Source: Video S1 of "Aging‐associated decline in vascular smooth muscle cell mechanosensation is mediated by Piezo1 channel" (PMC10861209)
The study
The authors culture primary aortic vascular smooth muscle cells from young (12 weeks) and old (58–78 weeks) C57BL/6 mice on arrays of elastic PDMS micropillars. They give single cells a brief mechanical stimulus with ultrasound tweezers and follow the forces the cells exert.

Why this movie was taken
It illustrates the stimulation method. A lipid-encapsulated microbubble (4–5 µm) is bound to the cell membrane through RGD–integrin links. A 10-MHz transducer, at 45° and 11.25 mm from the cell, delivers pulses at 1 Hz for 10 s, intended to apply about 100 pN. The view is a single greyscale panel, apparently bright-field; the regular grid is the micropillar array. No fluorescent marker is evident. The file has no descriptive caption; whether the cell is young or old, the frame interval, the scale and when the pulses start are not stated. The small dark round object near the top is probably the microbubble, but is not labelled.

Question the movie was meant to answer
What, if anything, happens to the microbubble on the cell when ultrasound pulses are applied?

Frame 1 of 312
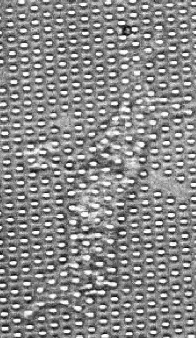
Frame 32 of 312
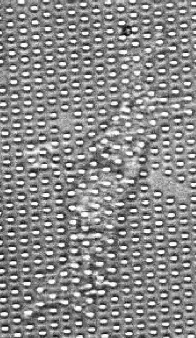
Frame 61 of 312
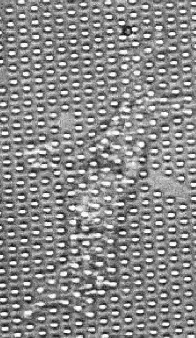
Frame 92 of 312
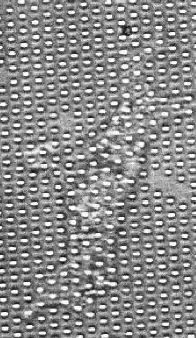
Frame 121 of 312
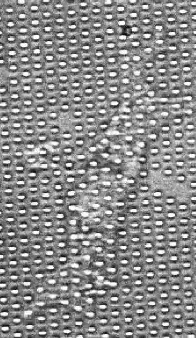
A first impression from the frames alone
The microbubble makes ten regular two-position excursions, holding each position for about half a cycle. The frames show ten outward steps (about frames 14, 44, 74, 103, 134, 164, 194, 225, 254, 284), each reversed about 15 frames later, while neighbouring pillars stay still. Ten cycles match the stated ten pulses at 1 Hz if the frames are about 1/30 s apart. The steps take only a few frames and are followed by plateaus. This implies either a force held on for about half of each second or a slow return after a short pulse, and the background does not give pulse duration. The link to ultrasound is inferred from timing.

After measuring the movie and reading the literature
Ultrasound holds a cell-bound bubble for half-second pushes
In one film of one bubble near one muscle cell, the bubble shifts sideways ten times, stays there for about half of each cycle and comes back, which fits (but does not prove) ultrasound switched on for half of each second, an ordinary setting for this method.

What cannot be tested comes first. There is one film of one bubble, with no transducer trigger, no no-ultrasound film, no stated frame rate and no second pulse duration. The link to ultrasound and the length of each pulse are therefore inferred.

What is seen is clear. The dark ring beyond the cell's upper end alternates between two positions in 10 of 10 cycles. Its patch has 84% of its power near a 30-frame period, against at most 7% in bubble-free patches. Outward steps are 29.97±0.55 frames apart and each is reversed 15.7±0.8 frames later. Both edges move up the image, by 0.7-1.2 px per cycle. Pillars beyond about 15 px do not follow; the six touching ones cannot be judged because the bubble overlaps them.

Is the force held, or does the tether return slowly? A hold followed by a sharp return fits better than a jump with exponential decay in 10 of 10 cycles, by two measures. The hold is not perfect: cycle 9 relaxes by 18% of its step, and the image pattern creeps slightly outward in every hold. A force on for about half of each cycle is the better reading.

Against this stands a coincidence. Video keyframes also recur about every 30 frames, and 10 of 10 returns come 0.7-3.2 frames before one; in two, over half the displacement remained in the last frame before it. Outward steps lie 11-13 frames after keyframes, so compression did not create the motion, but it may shift return times by 1-3 frames. A minor focus change is also likely, since the lower edge moves more than the upper.

The source paper cites this video for bubble displacement and plots ten excursions in Fig. 1c, at about two points per second, which hides the holds. I found no pulse duration in the Methods passages or the supplementary methods. Supplementary Figs S1-S6 and main Figs 3 and 5 add no bubble trace. Its swing of about 2 µm exceeds my estimate of 0.3-0.5 µm for this unscaled film, which is unexplained.

The behaviour is ordinary. The nearest paper opened describes 1 Hz pulses at up to 50% duty displacing integrin-bound bubbles, with recoil between pulses; another used ten 500 ms pulses at 1 Hz over 10 s. All that is left as new is an inferred pulse length for this film. Observation confirmed; interpretation partly supported, because the cause is untested; interest low.

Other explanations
1. Short pulse, then slow return. For: bubble tethers recover over time; cycle 9 relaxes by 18%. Against: the decay model fits worse in 10 of 10 cycles by both measures, and PC1 creeps outward, not back. Only an exponential with time constant of at least 5 frames was tested. Probability about 0.04.
2. Compression artefact. For: keyframes at 32, 61, 92, 121, 152, 181, 212, 241, 272, 301 share the period; 10 of 10 returns come 0.7-3.2 frames before one, and 10 of 10 outward steps come 10.9-13.2 frames after one. In 2 of 10 returns the bubble was still over half displaced in the last frame before the keyframe. Against: a returning bubble moves before the keyframe in the other 8; outward steps have no keyframe near them; the change is a local coherent shift. A common 1 s period for both is the likely reason (inference). As cause of the motion about 0.02; as a blur of 1-3 frames on return times, likely.
3. Stage or focus oscillation. Against: only slow drift of about 0.2 px overall; remote pillars do not follow. Below 0.01.
4. Movement partly along the optical axis, or a size change. For: lower edge moves 1.2 px, upper 0.7 px, apparent height falls by about 0.5 px, ring texture changes. Against as sole cause: both edges move the same way. Likely a minor addition; not separable here.
5. Another 1 Hz driver, such as streaming or mechanical coupling to the dish. Not testable without the trigger; motionless far pillars argue against dish movement. About 0.05.

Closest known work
Nearest: PMC10590420 (opened): 4.3 µm integrin-bound bubbles on human stem cells, 1 Hz, duty 5, 25 or 50%; movement follows pulse timing. Same: 1 Hz, displacement during the pulse, recoil after. Different: cell type, 1.24 MHz, peak 4.74 µm and residual 2.97 µm at 50% duty.
PMC6450871 (opened): macrophages, ten pulses at 1 Hz of 500 ms over 10 s, 45 degrees. Different: 1.25 MHz, force chosen to damage cells; its creep test used 50 ms.
PMC8791986 (opened in part): very similar set-up in vascular smooth muscle, figure of relative bubble movement under 10 s, 1 Hz. Figure not viewed, pulse duration not found.
PMC6113316 (listed only, not opened).
Left as new: only an inferred pulse length for this one film, a missing method detail.

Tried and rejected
Dark-weighted centroid: too noisy, because pillars overlap the bubble. Linear shift-plus-dilation fit: explained only about 17% of the change. First edge tracker: lost the lower edge in some late frames and inflated cycle 9 to 2.1 px; replaced by medians over columns. Pulse-locked motion of distant pillars: none above noise. Whole-bubble expansion: rejected, both edges move the same way. My first wording, plateaus flat to 0.1 px throughout: narrowed after the per-cycle test, because cycle 9 relaxes by 0.21 px and PC1 creeps.

